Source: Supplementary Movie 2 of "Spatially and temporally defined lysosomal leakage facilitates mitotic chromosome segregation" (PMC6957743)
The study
The authors use cultured human cells and mouse tissues to ask whether lysosomes and their protease cathepsin B have any role in mitosis. They apply drugs or deplete genes, then examine dividing cells in fixed and live samples.

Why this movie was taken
It is the vehicle control for two companion movies of cells given lysosomal inhibitors (concanamycin A or Ca-074-Me). Human U2OS osteosarcoma cells were held in late G2 with the CDK1 inhibitor RO3306, released by washing, and given DMSO only for 2 h. They express H2B-EGFP (green, histone, marks chromatin) and mCherry-α-tubulin (red, microtubules). A single panel shows a field of several cells; each frame is a merged maximum projection of live spinning-disc confocal images. Frames are 2 min apart, 33 in all, so about an hour; no clock is printed, and the time from release to the first frame is not given. Scale bar 15 µm.

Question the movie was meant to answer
How do chromatin and microtubules behave over time in vehicle-treated cells after release from late G2 arrest, and how are the chromosomes distributed if a cell divides?

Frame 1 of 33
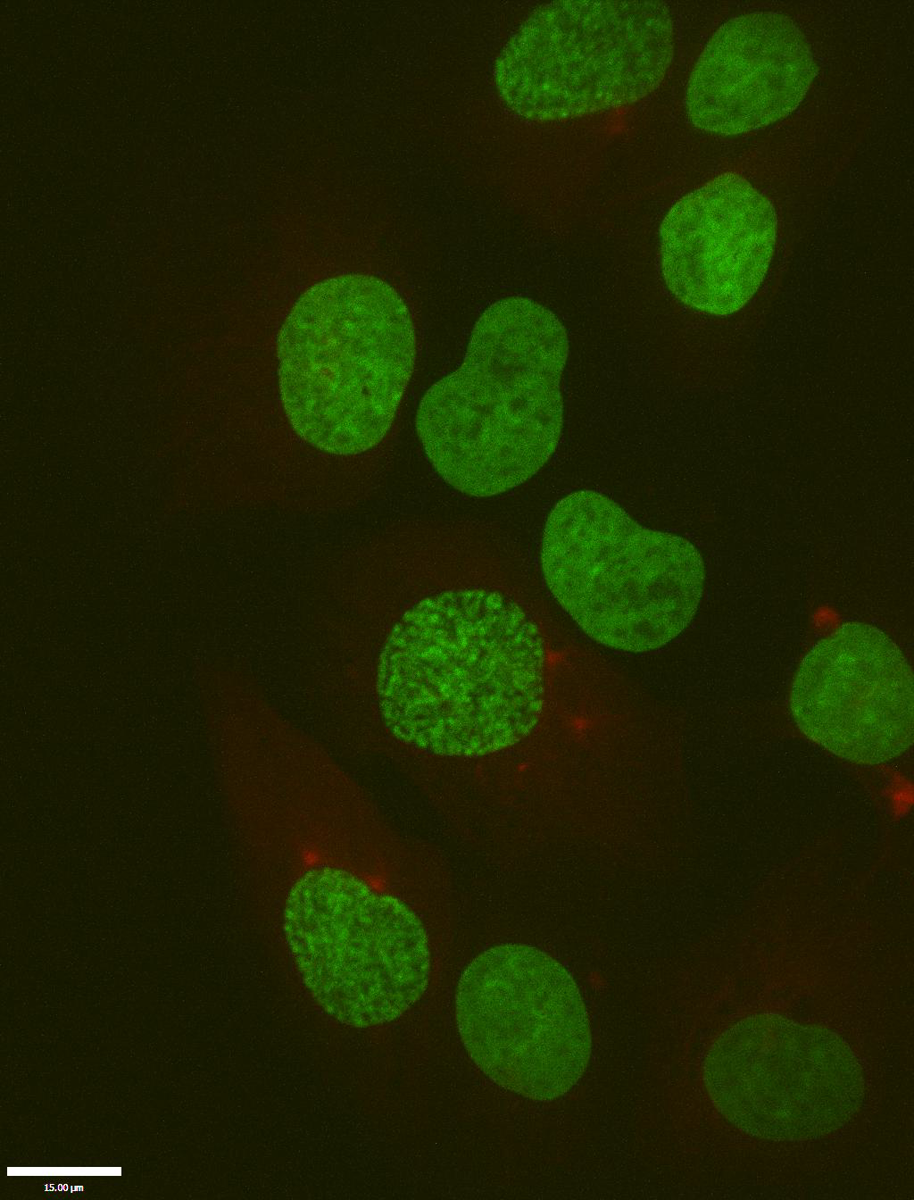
These U2OS cells are starting mitosis out of step with one another. RO3306 blocks CDK1, the kinase that, with cyclin B, drives mitotic entry; once it is washed out, CDK1 can promote chromosome condensation, centrosome maturation and nuclear envelope breakdown. Microtubules then build a bipolar spindle, which aligns the chromosomes and pulls sister chromatids apart. The study asks whether lysosomes and cathepsin B contribute to this. Neither is labelled here, so these DMSO-treated cells provide the reference for how chromosomes are shared out when lysosomes are not inhibited.

Three of the eleven nuclei appear to be in prophase: their H2B-marked chromatin has condensed into coarse grains and short threads, most advanced in the round central nucleus. Their envelopes are probably still intact, since the chromatin keeps a smooth nuclear boundary and no spindle has formed. Beside the lower-left prophase nucleus, mCherry-α-tubulin marks two separate foci, one near a notch in the nucleus, probably separated centrosomes nucleating microtubules. The central cell has similar foci, though one lies away from the nucleus. The other nuclei have more even, interphase-like chromatin. They may be late in G2 or may not have been caught by the block; DNA content is not measured here. The lobed nuclei are probably interphase shape variants, as their chromatin is uncondensed.

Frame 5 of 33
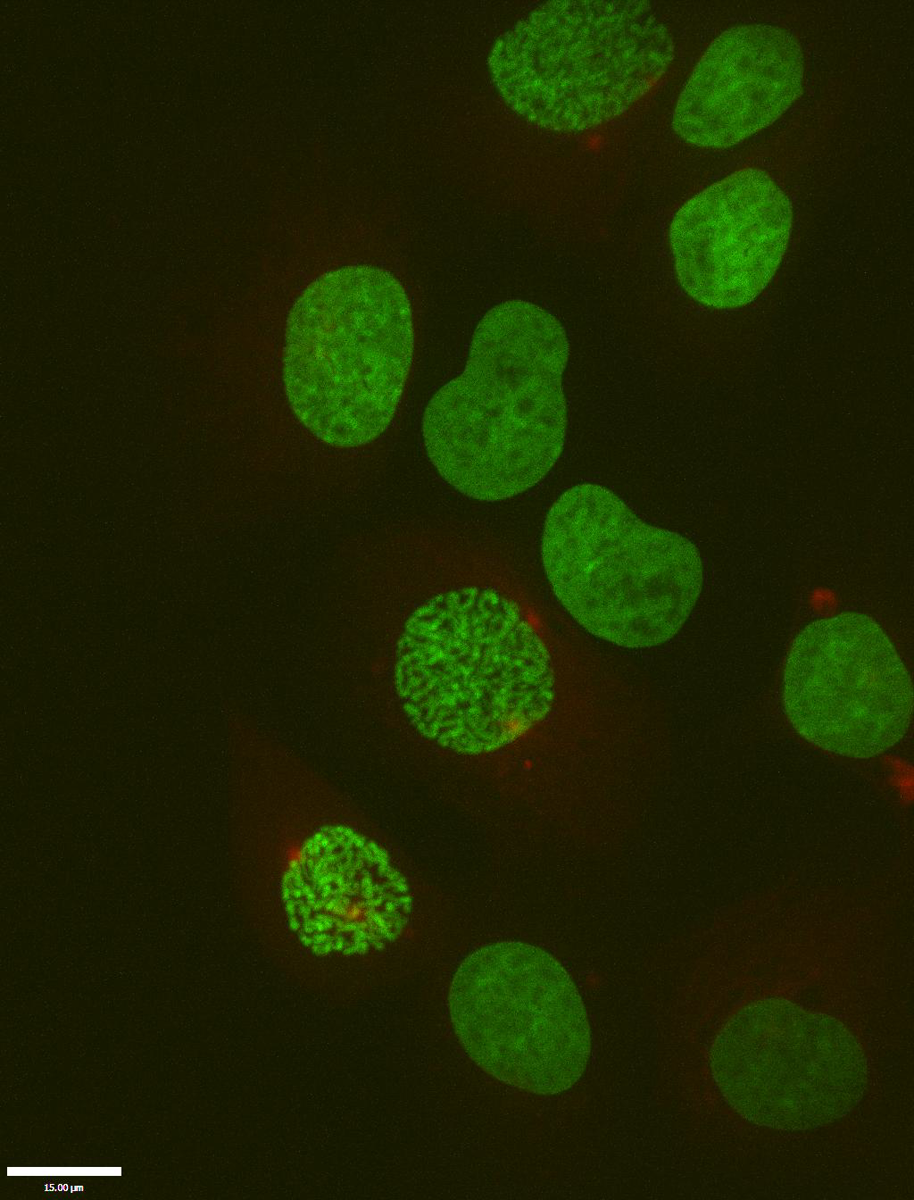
All three prophase cells are positioning centrosomes for spindle assembly, and the lower-left one has overtaken the central one. In the lower-left cell, one centrosome pushes into the nuclear notch, then both lie over the nucleus. This fits dynein on the nuclear envelope, which tethers centrosomes to the nucleus in G2 and prophase [PMC2850381]. H2B-marked chromatin thickens into distinct rods, and in the last 2 minutes the chromosome mass becomes smaller and rounder, with a ragged edge. The envelope has probably just broken down, although no envelope marker confirms this. In other U2OS work, actomyosin on envelope remnants gathers chromosomes inward at this stage [PMC6634967], which could explain the sudden contraction. The cell's tapered end is also retreating, consistent with mitotic rounding.

In the central cell, the outlying centrosome reaches the nucleus while the pair spreads from about 9 to 14 µm apart, probably driven by kinesin-5 and dynein. Its smoother outline suggests an intact envelope. The upper prophase cell starts this step later but completes much of it: its two tubulin foci, about 2 µm apart at first, move to about 11 µm apart along the nuclear edge in 8 minutes while its chromatin coarsens slightly. The interphase-like nuclei do not visibly advance.

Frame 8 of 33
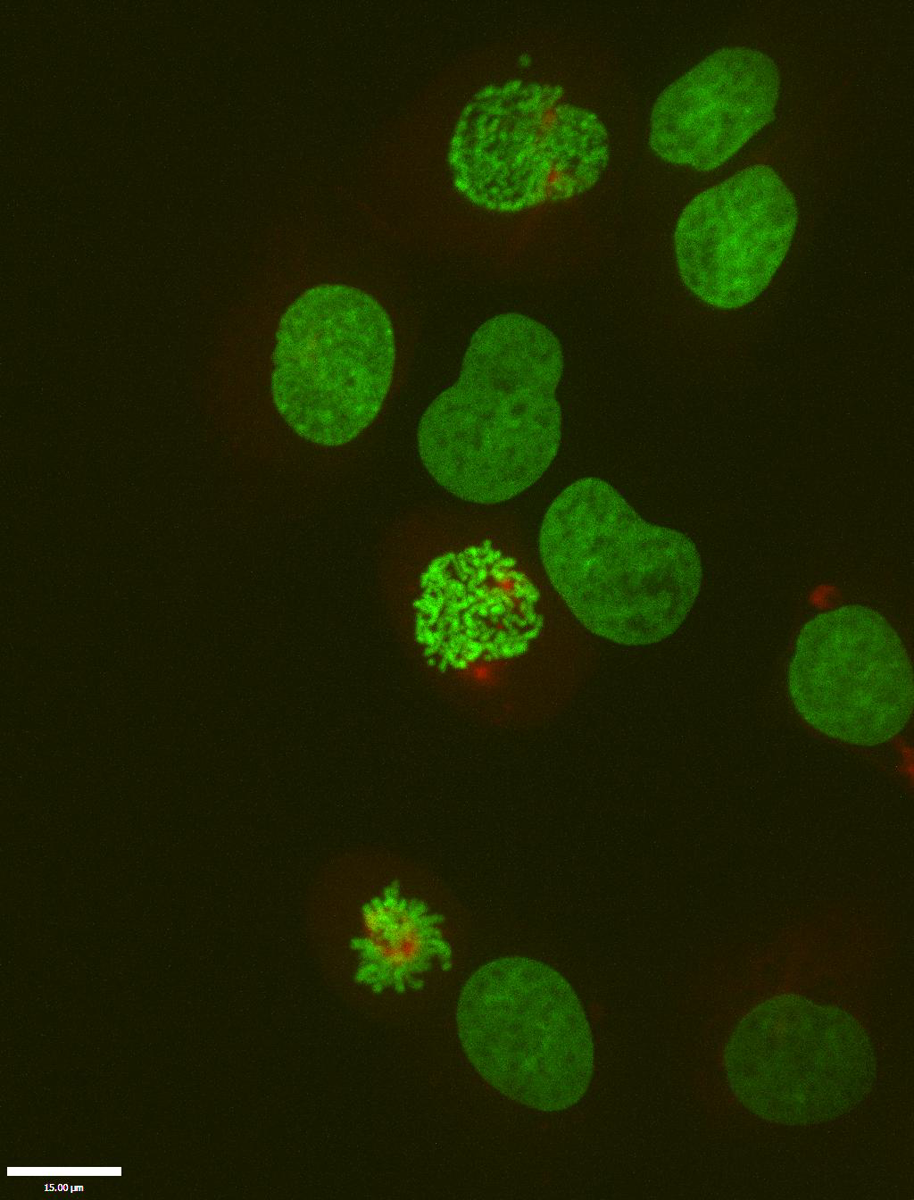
The lower-left cell is now in prometaphase and building its spindle. Its chromosomes cluster into a rosette, arms outward around mCherry-α-tubulin-marked microtubules, which fits kinetochores being held centrally while chromokinesins push the arms away. The two poles drop from about 11 to 6 µm apart within 2 minutes, then stay close. This is probably the loss of nuclear-envelope anchorage plus inward pull from new attachments, although tilt would also shorten the projected distance.

The central cell follows about 6 minutes later: its chromosome mass holds near 21 µm for one frame, then shrinks to about 16 µm as rods become distinct and the cell rounds. The same contraction with a ragged edge suggests envelope breakdown here too. In the upper prophase cell, both centrosomes now lie in a groove across the nucleus, as expected if dynein draws them against the envelope. A small H2B-positive body outside that nucleus may be a micronucleus; its origin was not seen.

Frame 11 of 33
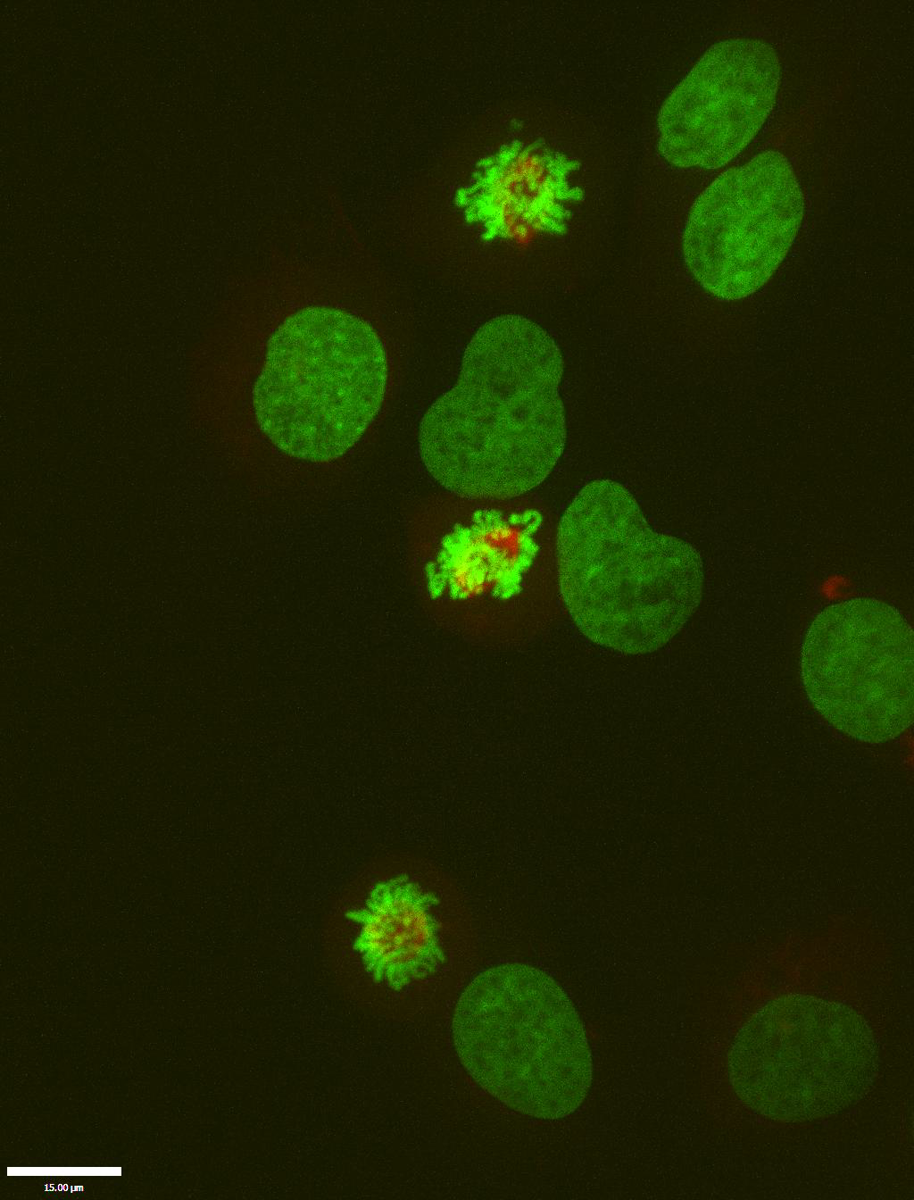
The upper cell now passes into prometaphase, so all three early-mitotic cells are building spindles. Its H2B-marked chromosomes are distinct rods after 2 minutes, then draw inward with a ragged edge over the next 4, probably just after envelope breakdown. By the end, chromosome arms splay out around a spindle still running along the former nuclear groove. The small H2B-positive body stays outside, so this chromatin has not joined the main set.

In the central cell, the poles close from about 12 to 8 µm within 2 minutes and then stay roughly 8–10 µm apart, while the tubulin-rich foci broaden into two arrays that join into a short bipolar spindle. This fits rapid microtubule nucleation and new kinetochore attachments. Its chromosomes also shift several micrometres, probably through rounding and spindle centring, but remain unaligned.

The lower-left rosette becomes more even around a central tubulin signal without two clear poles. This suggests an end-on spindle and strengthens tilt as the explanation for the earlier pole shortening. It may be nearing metaphase; sister chromatids have not visibly separated.

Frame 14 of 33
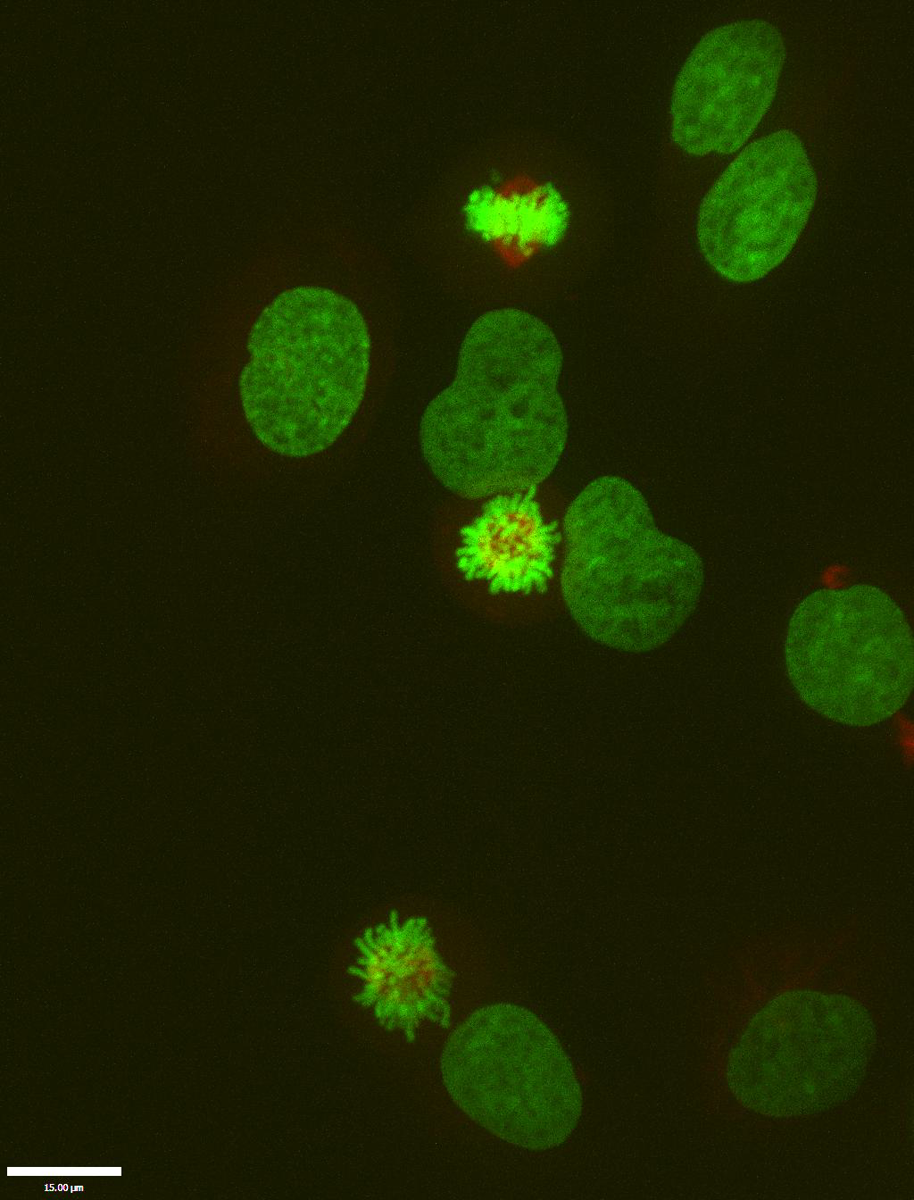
The upper cell has gathered most chromosomes onto a metaphase-like plate within about 6 minutes. Microtubules now form two tapered half-spindles with poles roughly 12 µm apart, while the H2B-marked mass flattens along that axis from about 13 to 9 µm, mostly in the first 4 minutes. This fits kinetochore motors and microtubule turnover bringing sister pairs to the equator, helped by chromokinesins pushing arms from the poles. A little chromatin still lies near the lower pole, so alignment may be incomplete. The small H2B-positive body travels beside the plate without clearly joining it.

The central cell turns its irregular mass into a rosette as its offset tubulin foci merge into one central signal. Its spindle has probably rotated toward the viewing axis, hiding its poles.

The lower-left rosette persists with arms still radiating. Seen end-on, metaphase cannot be told from late prometaphase. No cell has visibly separated its sister chromatids, consistent with anaphase being held back until kinetochore attachments satisfy the spindle checkpoint.

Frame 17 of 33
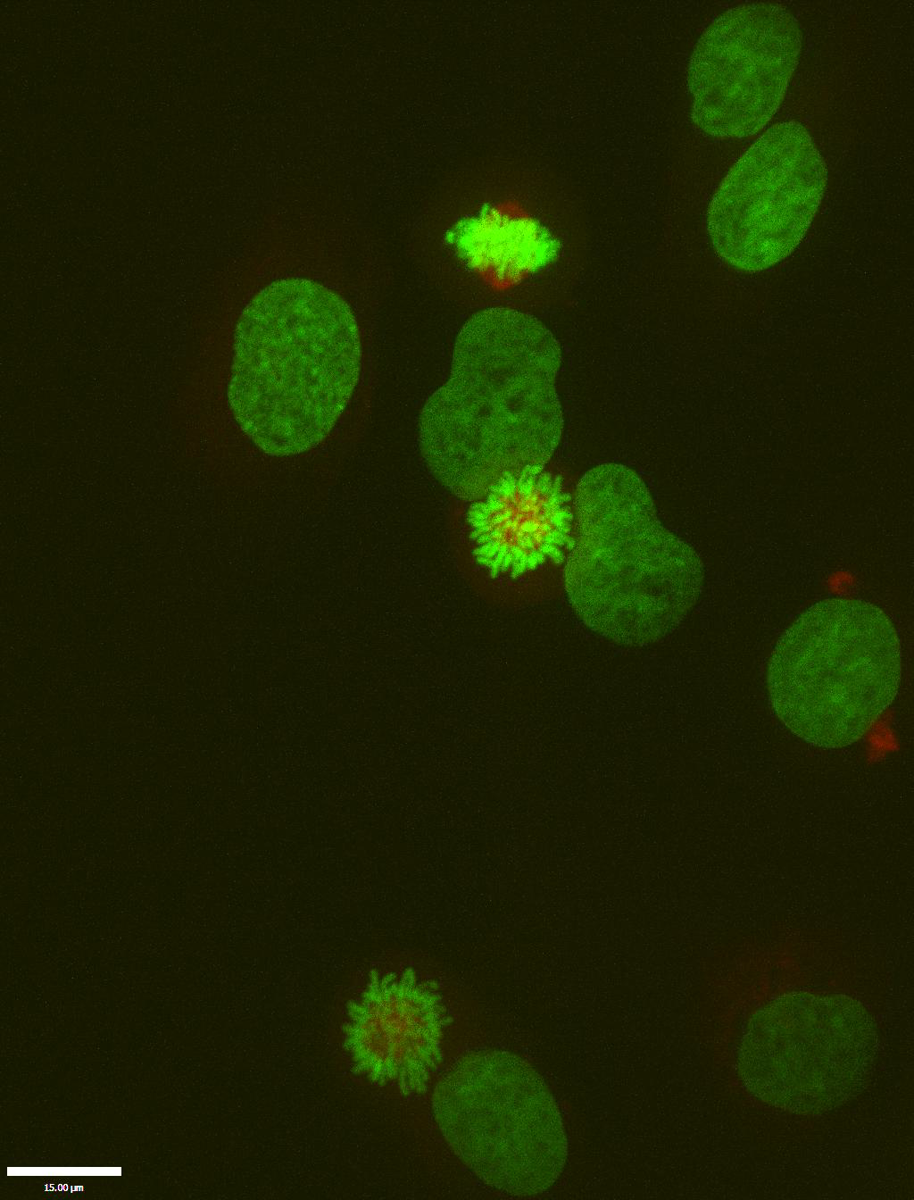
The three mitotic cells remain before anaphase, refining and repositioning chromosomes that are still held as one set. In the upper cell, the poles stay about 12 µm apart while the spindle and plate rock slightly, as expected if cortical dynein pulls on astral microtubules. Its chromosome mass does not thin steadily, and arms still project toward the poles. The small H2B-positive body fades from view beside the plate; it may have joined it or be hidden behind it.

The central rosette becomes more even, with arms pointing outward around a clearer tubulin centre. This strengthens the end-on reading, with kinetochores probably held near the spindle.

The lower-left cell's rosette also becomes rounder and moves about 7 µm together with its neighbour's nucleus, while the lower-right nucleus barely shifts. Neighbour movement or adhesion probably carries it. Roughly 24 minutes after its inferred envelope breakdown, it has not separated its chromatids; that is within the usual range for U2OS cells, so it does not imply an arrest.

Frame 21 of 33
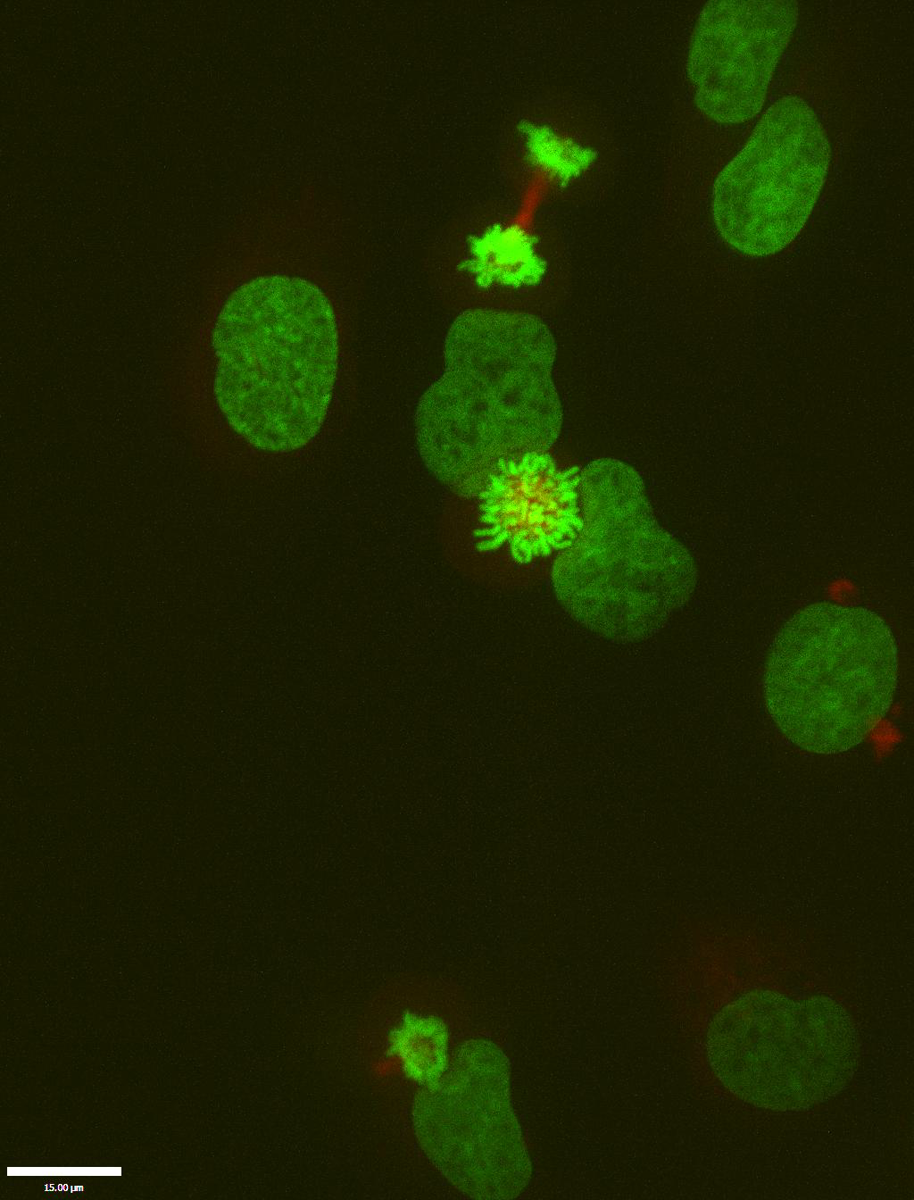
The upper and lower-left cells have now probably satisfied the spindle checkpoint. APC/C activation then leads separase to cut cohesin, releasing sister chromatids together. In the upper cell, one mass still spans the spindle before two sets appear within the next 2 minutes, their centres about 10 µm apart. Trailing chromosome arms still reach between them, but clear as the sets move to about 14 and then 15 µm apart, without an obvious persistent bridge. Broad midzone microtubules then gather into one narrow bundle, probably squeezed by an ingrowing cleavage furrow, although the membrane is unlabelled.

The lower-left rosette shrinks from about 13 to 9 µm across, while chromatin fragments appear opposite, move away and disappear, followed by a tubulin bundle. Most of its sister set probably lies outside the imaged depth, so equal sharing cannot be judged; genuine lagging chromatin is not excluded. This supports the end-on reading.

The central rosette remains unseparated roughly 26 minutes after inferred envelope breakdown, so anaphase follows each cell's own timing, not entry order.

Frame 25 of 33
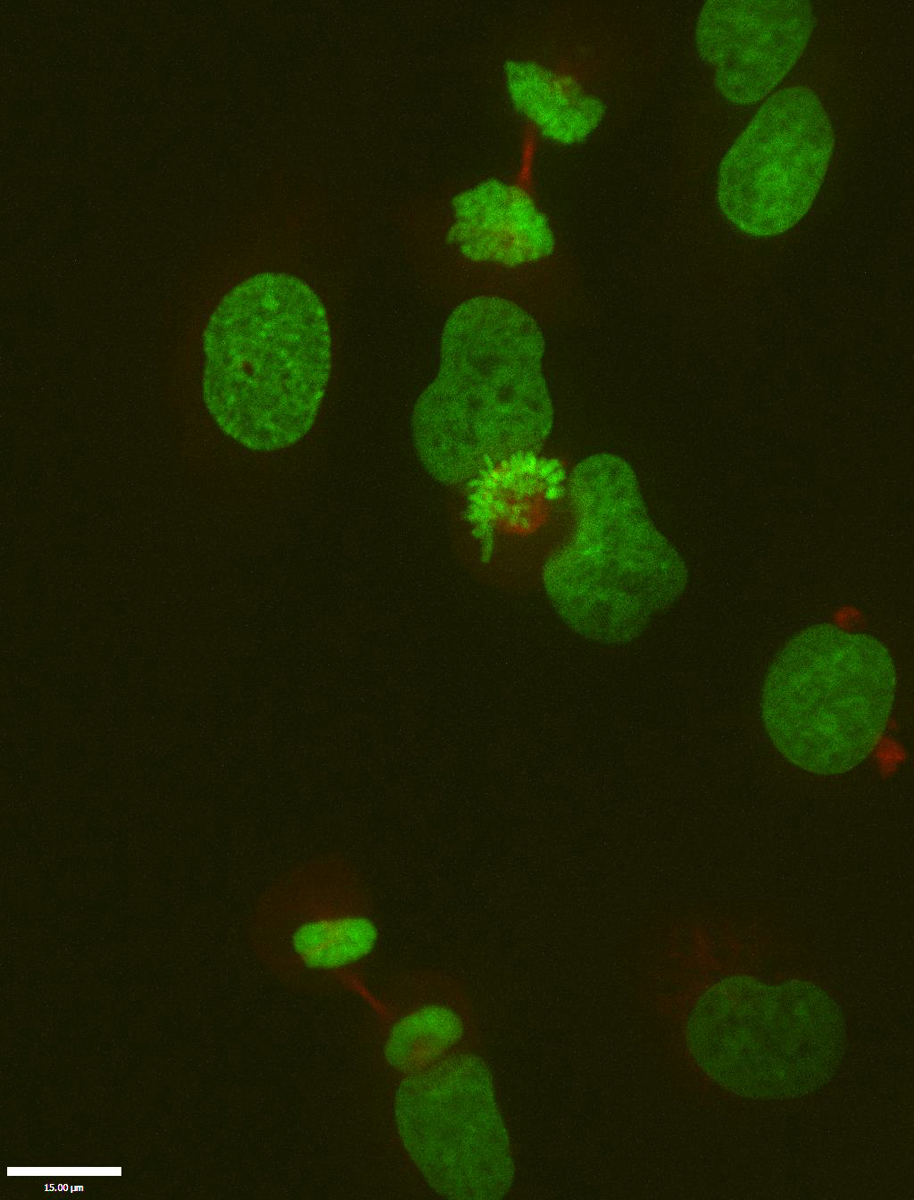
The central cell still holds its chromosomes as one set, about 34 minutes after inferred envelope breakdown, while its spindle probably tips out of the end-on view. Its rosette persists for 6 minutes, then within 2 minutes opens into an arc beside a rounded tubulin mass that is brightest at two opposite edges, as if both poles were swinging into the image plane. Uneven cortical pulling or crowding by the adjoining cells could turn it. No second chromosome set is visible, so these frames do not show sister separation, although a set outside the imaged depth cannot be excluded.

The lower-left cell now reveals its second chromosome set, first as a small piece and then as a full mass. This supports the earlier out-of-depth explanation, with daughter settling or tilting probably bringing it into view. No lagging chromatin is visible between the daughters, and a thin midzone bundle links them. Their smoother outlines suggest nuclear reassembly.

In the upper cell, the sets separate only slightly further, to about 17 µm, while each broadens and its H2B signal becomes more diffuse. This fits telophase decompaction as CDK1 substrates are dephosphorylated. The thinning tubulin bundle suggests continued furrow ingression. A faint H2B-positive speck now lies on the pole side of the farther daughter; it may be the small body that faded beside the plate, but it was not followed between the two places.

